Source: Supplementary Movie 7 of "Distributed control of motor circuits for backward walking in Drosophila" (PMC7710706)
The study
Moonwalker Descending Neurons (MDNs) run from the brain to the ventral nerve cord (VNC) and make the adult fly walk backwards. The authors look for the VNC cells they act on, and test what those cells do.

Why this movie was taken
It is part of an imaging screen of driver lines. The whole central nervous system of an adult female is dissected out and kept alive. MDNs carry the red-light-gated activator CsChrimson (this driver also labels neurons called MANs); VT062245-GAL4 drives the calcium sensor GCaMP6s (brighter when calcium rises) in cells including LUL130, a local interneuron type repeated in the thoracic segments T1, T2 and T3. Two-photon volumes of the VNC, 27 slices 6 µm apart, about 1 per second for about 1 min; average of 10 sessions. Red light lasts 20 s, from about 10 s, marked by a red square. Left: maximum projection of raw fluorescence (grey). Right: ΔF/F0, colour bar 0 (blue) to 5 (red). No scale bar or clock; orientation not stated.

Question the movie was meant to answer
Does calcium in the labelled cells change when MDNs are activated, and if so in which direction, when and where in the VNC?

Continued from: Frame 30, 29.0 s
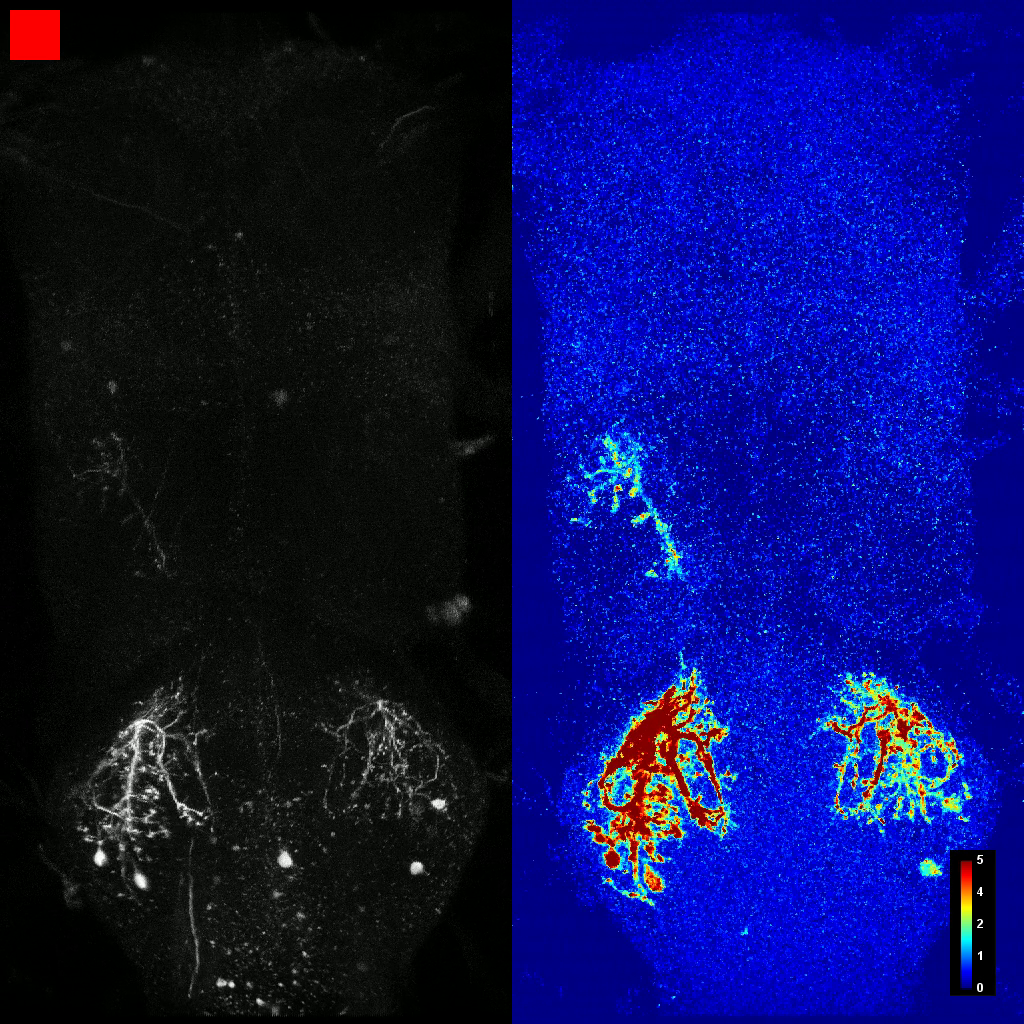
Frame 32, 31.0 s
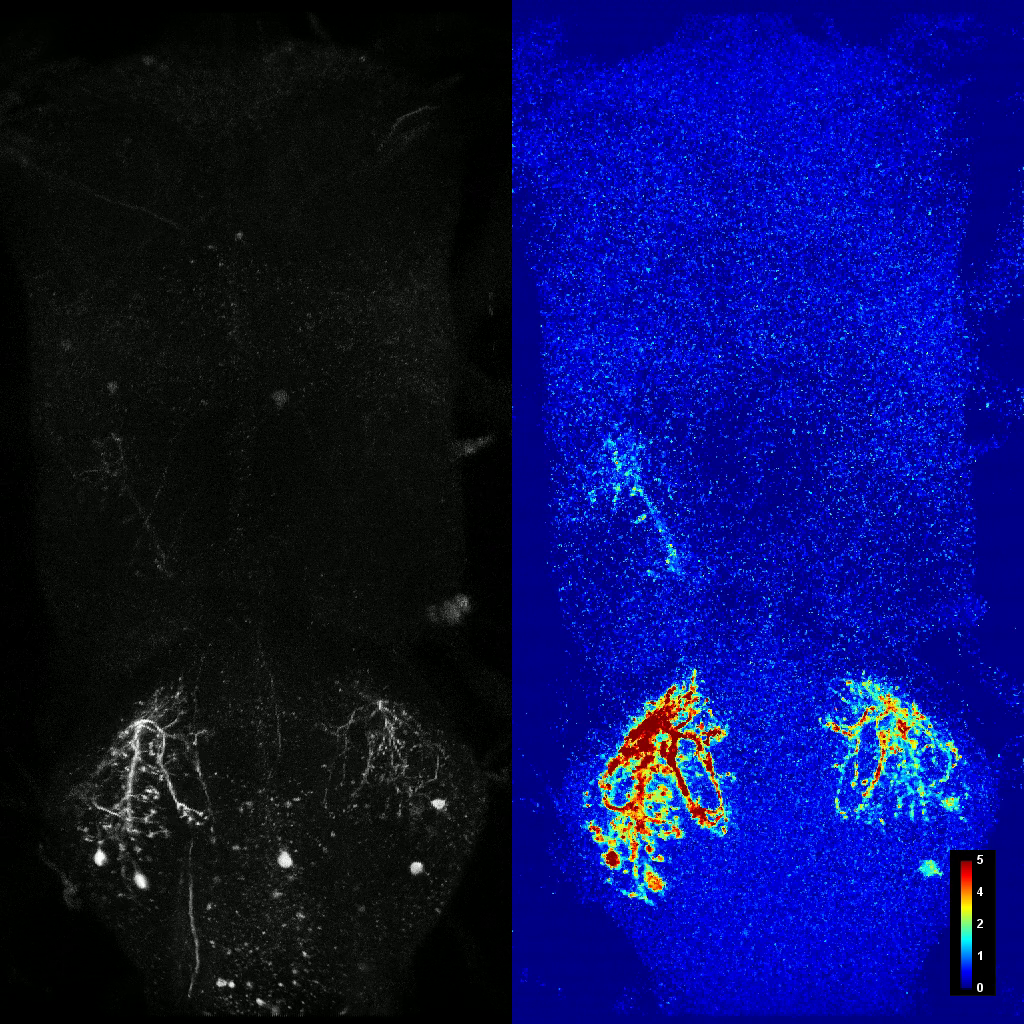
As soon as the light goes off, the excited neurons begin to lose calcium, so their plateau depended on continuing MDN drive rather than on a self-sustaining state in the cord. The fall starts within about one volume and is clear by 31 s. On the weaker side of probable T3, fine branches drop from about 2 to 4 to about 1 to 2, and the main neurites to 3 to 5. Opposite, fine branches leave the top of the scale while the thickest neurites remain on it, so any early loss there is hidden. The probable T2 tuft and neurite shrink to about 1 to 2.

Somata barely fall, again lagging the arbor. Thin branches probably clear calcium faster because they have more membrane for their volume. Calcium extrusion and slow GCaMP6s unbinding could account for much of the remaining signal, so firing may already have stopped, but a brief after-discharge cannot be excluded. No labelled cell shows a new rise at light-off.

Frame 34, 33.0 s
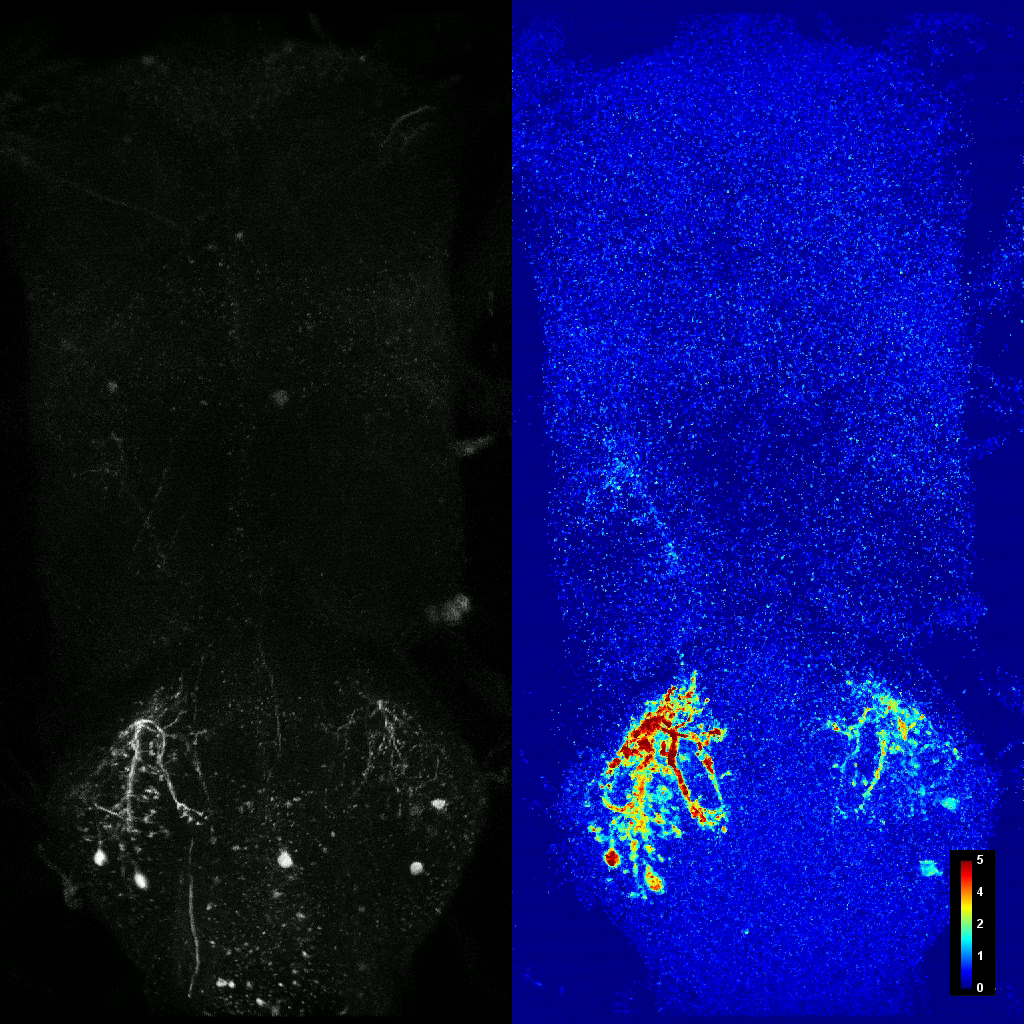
The T3 neurons (probable) keep clearing calcium, and with MDN drive gone nothing in the cord rekindles it. The fall is smooth from volume to volume. On the stronger side, much of the long neurite and its side branches come back on scale at about 2 to 4, so these cells are declining too, which clipping had partly hidden; only the thickest core stays at the top. Opposite, main neurites drop to about 2 to 3 and fine branches to about 1. The probable T2 tuft and neurite are nearly lost in noise, as expected if a small response shrinks in proportion.

Somata lag: on the stronger side one stays near 5 and the other eases to about 3 to 4, while the opposite pair have slipped to just under 2. That fits slow clearance from a large volume. The several-second tail probably combines a heavy calcium load with slow GCaMP6s, though weak fading after-discharge remains possible. No segment shows a rebound.

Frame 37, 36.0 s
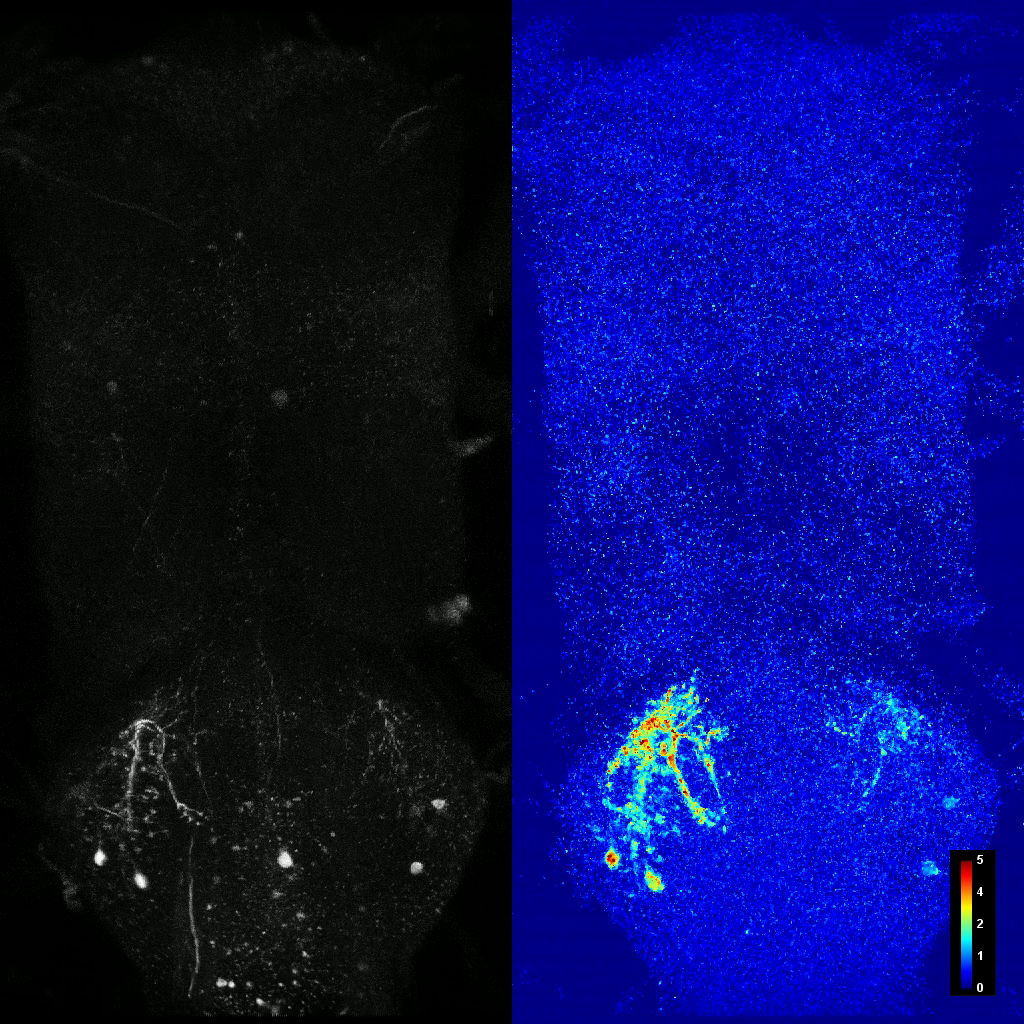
The probable T3 neurons are continuing to clear calcium about 6 s after MDN drive ended, and the decay has now reached the most heavily loaded neurites. On the stronger side, the core that had stayed off scale falls to about 3 to 5 with only scattered points at the top, and its fine branches to about 1 to 3. Opposite, main neurites drop to about 1 to 2 and many fine branches sink into noise. Over the last 3 s the weaker side's main neurites have lost about half of their raised signal and the stronger side's about a third. The stronger side's longer-lasting signal therefore reflects both its higher start and a somewhat slower decay, perhaps because thick, heavily loaded neurites clear calcium more slowly.

The smooth fall shows no second rise, fitting passive clearance plus slow GCaMP6s unbinding. Somata are now declining too: the brightest shrinks to a small core near 4 to 5, its neighbour eases to about 3 and the opposite pair to about 1. The probable T2 tuft and neurite keep only about a sixth of their rise and hardly stand out from noise, and probable T1 stays quiet.

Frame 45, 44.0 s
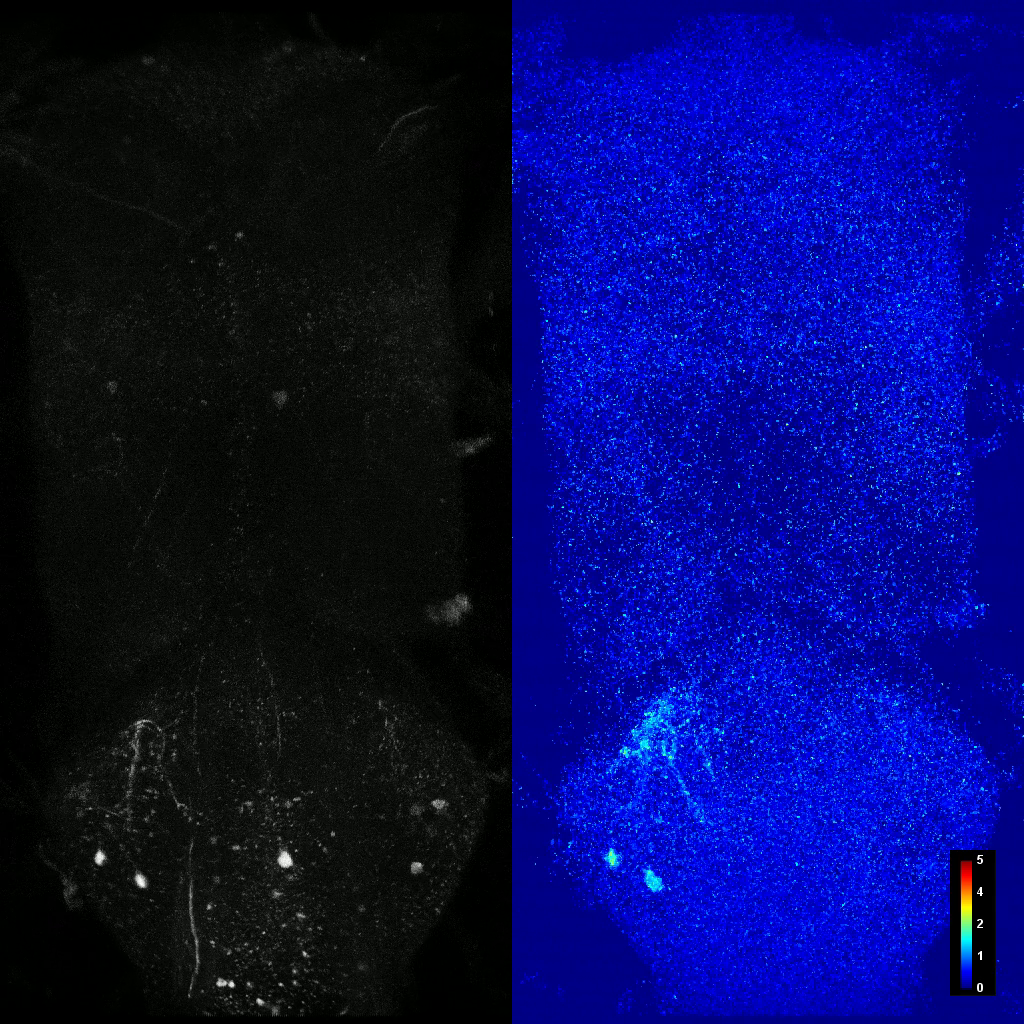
The probable T3 arbors are now nearly back at rest about 14 s after MDN drive ended, and the somata have become the last store of raised calcium. On the stronger side, ΔF/F0 in the main neurites falls from about 3 to 5 to about 2 by 40 s and only about 1 by 44 s, while fine branches thin into noise. The weaker arbor sinks almost to rest over about 40 to 43 s. Its two somata also fade into the speckle of the ΔF/F0 map, but in raw fluorescence they are still about half as bright again as before the light.

The stronger main neurites halve roughly every 4 to 5 s, against about 3 s on the weaker side earlier. GCaMP6s alone is expected to halve in about 1 s (PMC6197219), so slow clearance of a long calcium load, or fading activity, probably contributes. The two stronger-side somata still hold about 2 to 3 and 1 to 2, now above their own arbor. No segment rebounds, though a dip below baseline would be hard to see.

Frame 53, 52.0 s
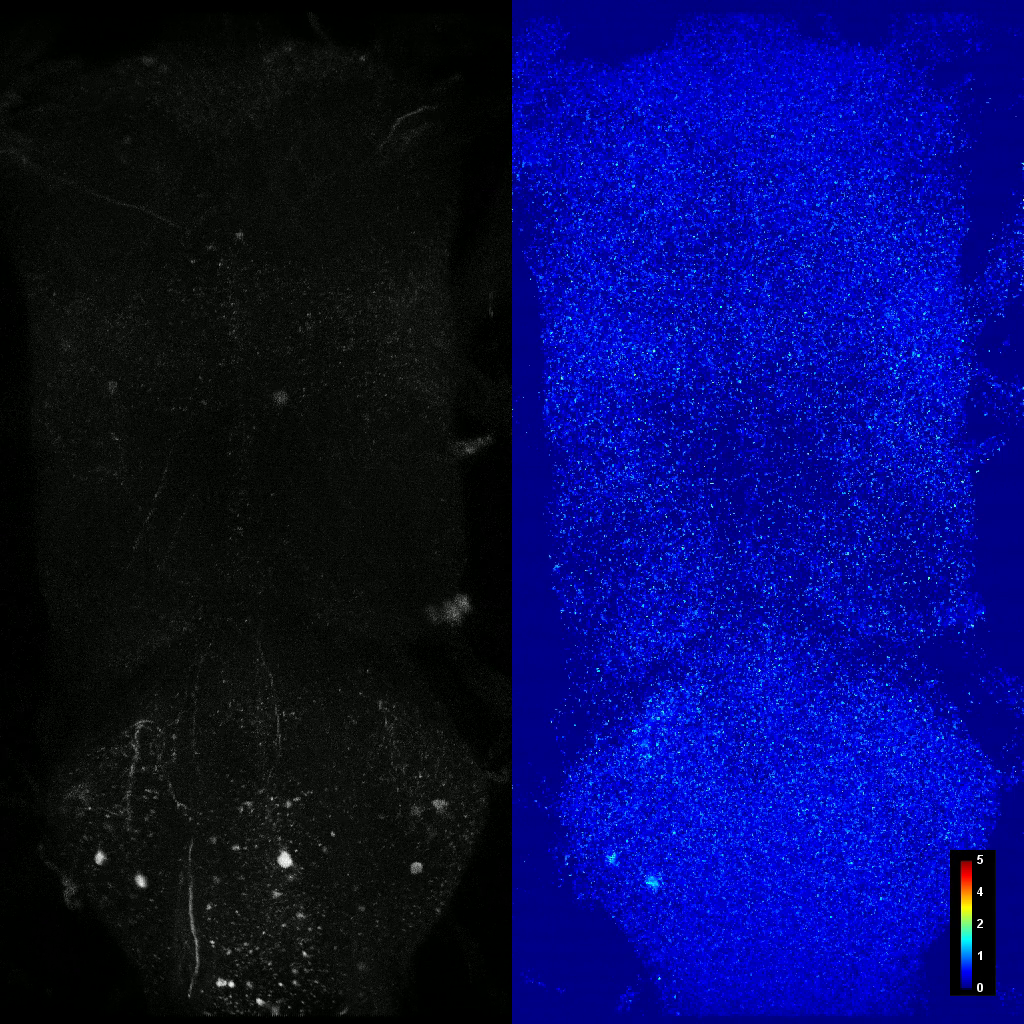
The probable T3 arbors have almost finished recovering, about 22 s after MDN drive ended. Their last arbor signal, on the stronger side, loses its branch outlines by about 48 s and by 52 s is only a faint haze of about 0.5 to 1, barely above noise; in raw fluorescence its thick neurites are still about 20% above rest.

The cell bodies lag far behind. The two somata beside this arbor are now the clearest calcium signal, having dropped to about 1 in ΔF/F0, and in raw fluorescence they are still nearly 50% brighter than before the light; the opposite pair, hidden in the ΔF/F0 speckle, are about 30 to 40% brighter. Of the stronger-side pair, the one that held more at 44 s, about 2 to 3, falls faster and ends level with or slightly below its neighbour. Clearance therefore differs between cell bodies, perhaps through differences in size, buffering or calcium extrusion, or because they belong to different cell types.

Probable T1 and T2 show only shifting noise, with no late rebound. The excitation is thus reversing smoothly, though the somata show that recovery is not complete.

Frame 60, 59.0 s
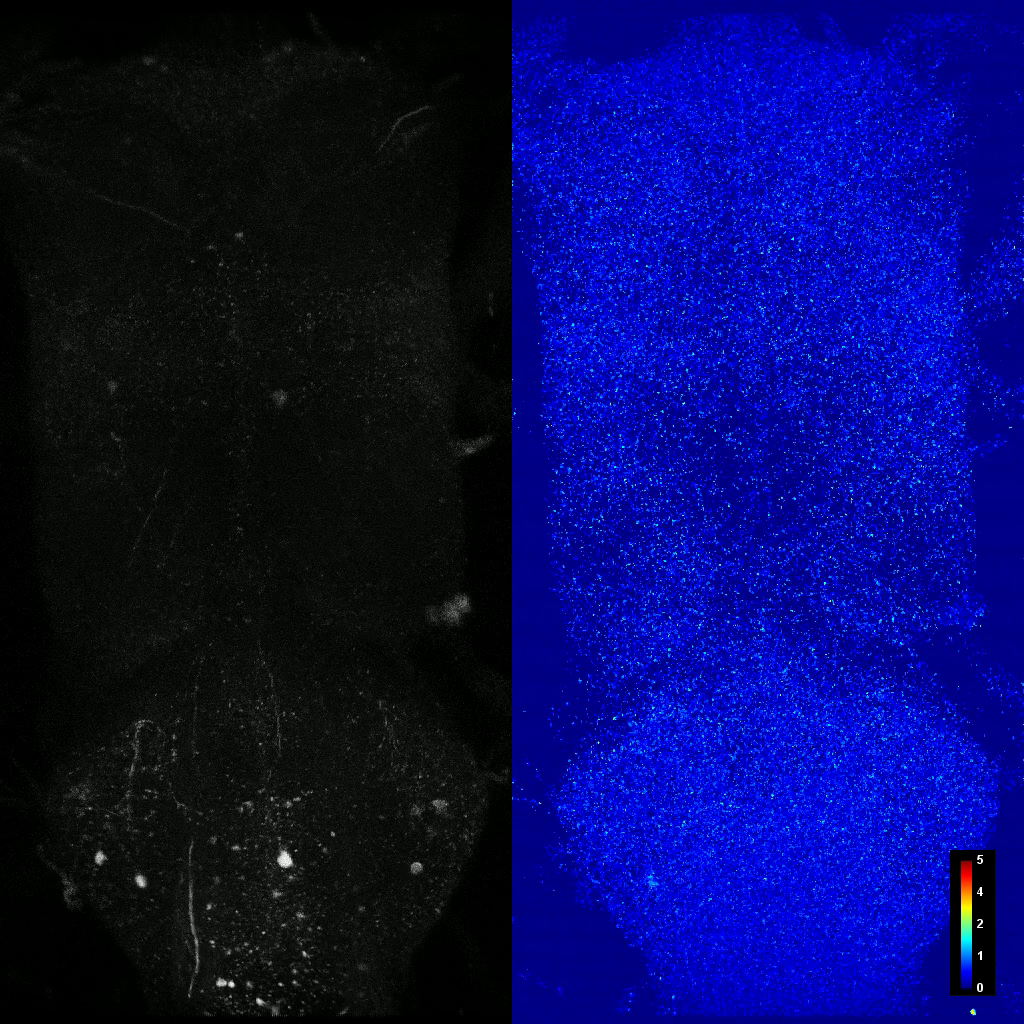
The probable T3 arbors have returned almost to baseline about 29 s after MDN drive ended, but their cell bodies have not. The last arbor haze sinks into noise, and of the two stronger-side somata, the more lateral one fades from the ΔF/F0 map by about 56 to 57 s, leaving a trace of about 0.5 to 1 only in the soma nearer the midline. In raw fluorescence, however, the stronger-side pair are still about 35 to 40% above rest and the opposite pair about 20 to 30%, while the unresponsive midline soma is unchanged. Calcium, or the sensor bound to it, therefore lingers in the responding somata well after the arbors recover.

Probable T1 and T2 show only shifting specks, with no late rebound. Over the whole recording, MDN activation produced a largely reversible calcium rise, strong and bilateral in probable T3, weak and very unequal between sides in T2, and undetected in T1. The study's own title for this movie names LUL130 in T3 as the preferred target, which the shape and place of the arbors fit. The movie does not establish a direct synapse, exclude MANs or other labelled cells, or rule out inhibition or responses too weak to see.

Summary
MDNs carry the backward-walking command from the brain to leg circuits in the ventral nerve cord, and GCaMP6s reported how VT062245 cells, including LUL130, responded. From 0 to 9 s the labelled cells rested. When the light came on at 10 s, calcium rose within about one volume in two lateral arbors, probably in T3 (hindleg), strongly on one side and more weakly on the other, and in two somata beside each. The stronger arbor soon neared a plateau, while the weaker one and the somata climbed for most of the light. One arbor, probably in T2, rose slowly from a weak start and was clear by 21 s, with two small somata ahead of it; the opposite side of T2 rose only faintly. All three main arbors stayed active to 29 s, although the strongest neurites were off scale. After the light went off, the signals fell from about 30 to 31 s. T2 was nearly lost in noise by 36 s, the weaker T3 arbor by about 43 s and the stronger one by 52 to 59 s, but the T3 somata were still about 20 to 40% above rest at the end. The excitation thus needed continuing MDN drive and was largely reversible, with no rebound.

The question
Yes: calcium in labelled cells rises when MDNs are activated. The rise begins at 10 s, lasts through 29 s and decays after light-off (36 s); the arbors are almost at baseline by 59 s, the somata not yet. It is strong and bilateral but unequal in probable T3, weak and almost one-sided in probable T2 (29 s), and undetected in probable T1. The movie answers direction, timing and place clearly for the responding arbors, but only partly for LUL130. The study's title for the movie names LUL130 in T3, but within the movie cell identity is inferred from shape and position, segments from the taper. MANs, other labelled cells and relayed input remain possible, no light control without CsChrimson is shown, and inhibition from this dim baseline could be missed.

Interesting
1. Excitation was graded, T3 over T2 over undetected T1, and slower where weaker: half the rise took about 1 s and 3 s in the main neurites of the two T3 arbors and about 7 s in T2. Sparse labelling in front may contribute, but the study's movie with the sensor in all neurons (Movie 3) also responds most in T3, and the male connectome reports strong MDN targeting of the hind legs (PMC13384506). Single-cell labelling and patch recordings in each segment would separate sensor level from synaptic drive.

2. Each active T3 side had two responding somata, and on the stronger side they lost calcium at different rates. Each arbor could therefore combine two neurons, perhaps of different types. Two somata per side is fairly sure, but that both feed the arbor is a guess. Multicolour flip-out or photoactivatable GFP in each soma would trace them.

3. The visible responses held for 20 s without clear fading, then decayed over many seconds. MDNs may provide sustained drive rather than a start signal. The plateau is fairly sure, although clipping could hide adaptation on the stronger side. LBL40, another MDN target, also decays slowly (Movie 5), so the tail may have a shared cause, such as lingering MDN firing or slow calcium clearance. Patch or voltage imaging during and after light would show whether firing persists.

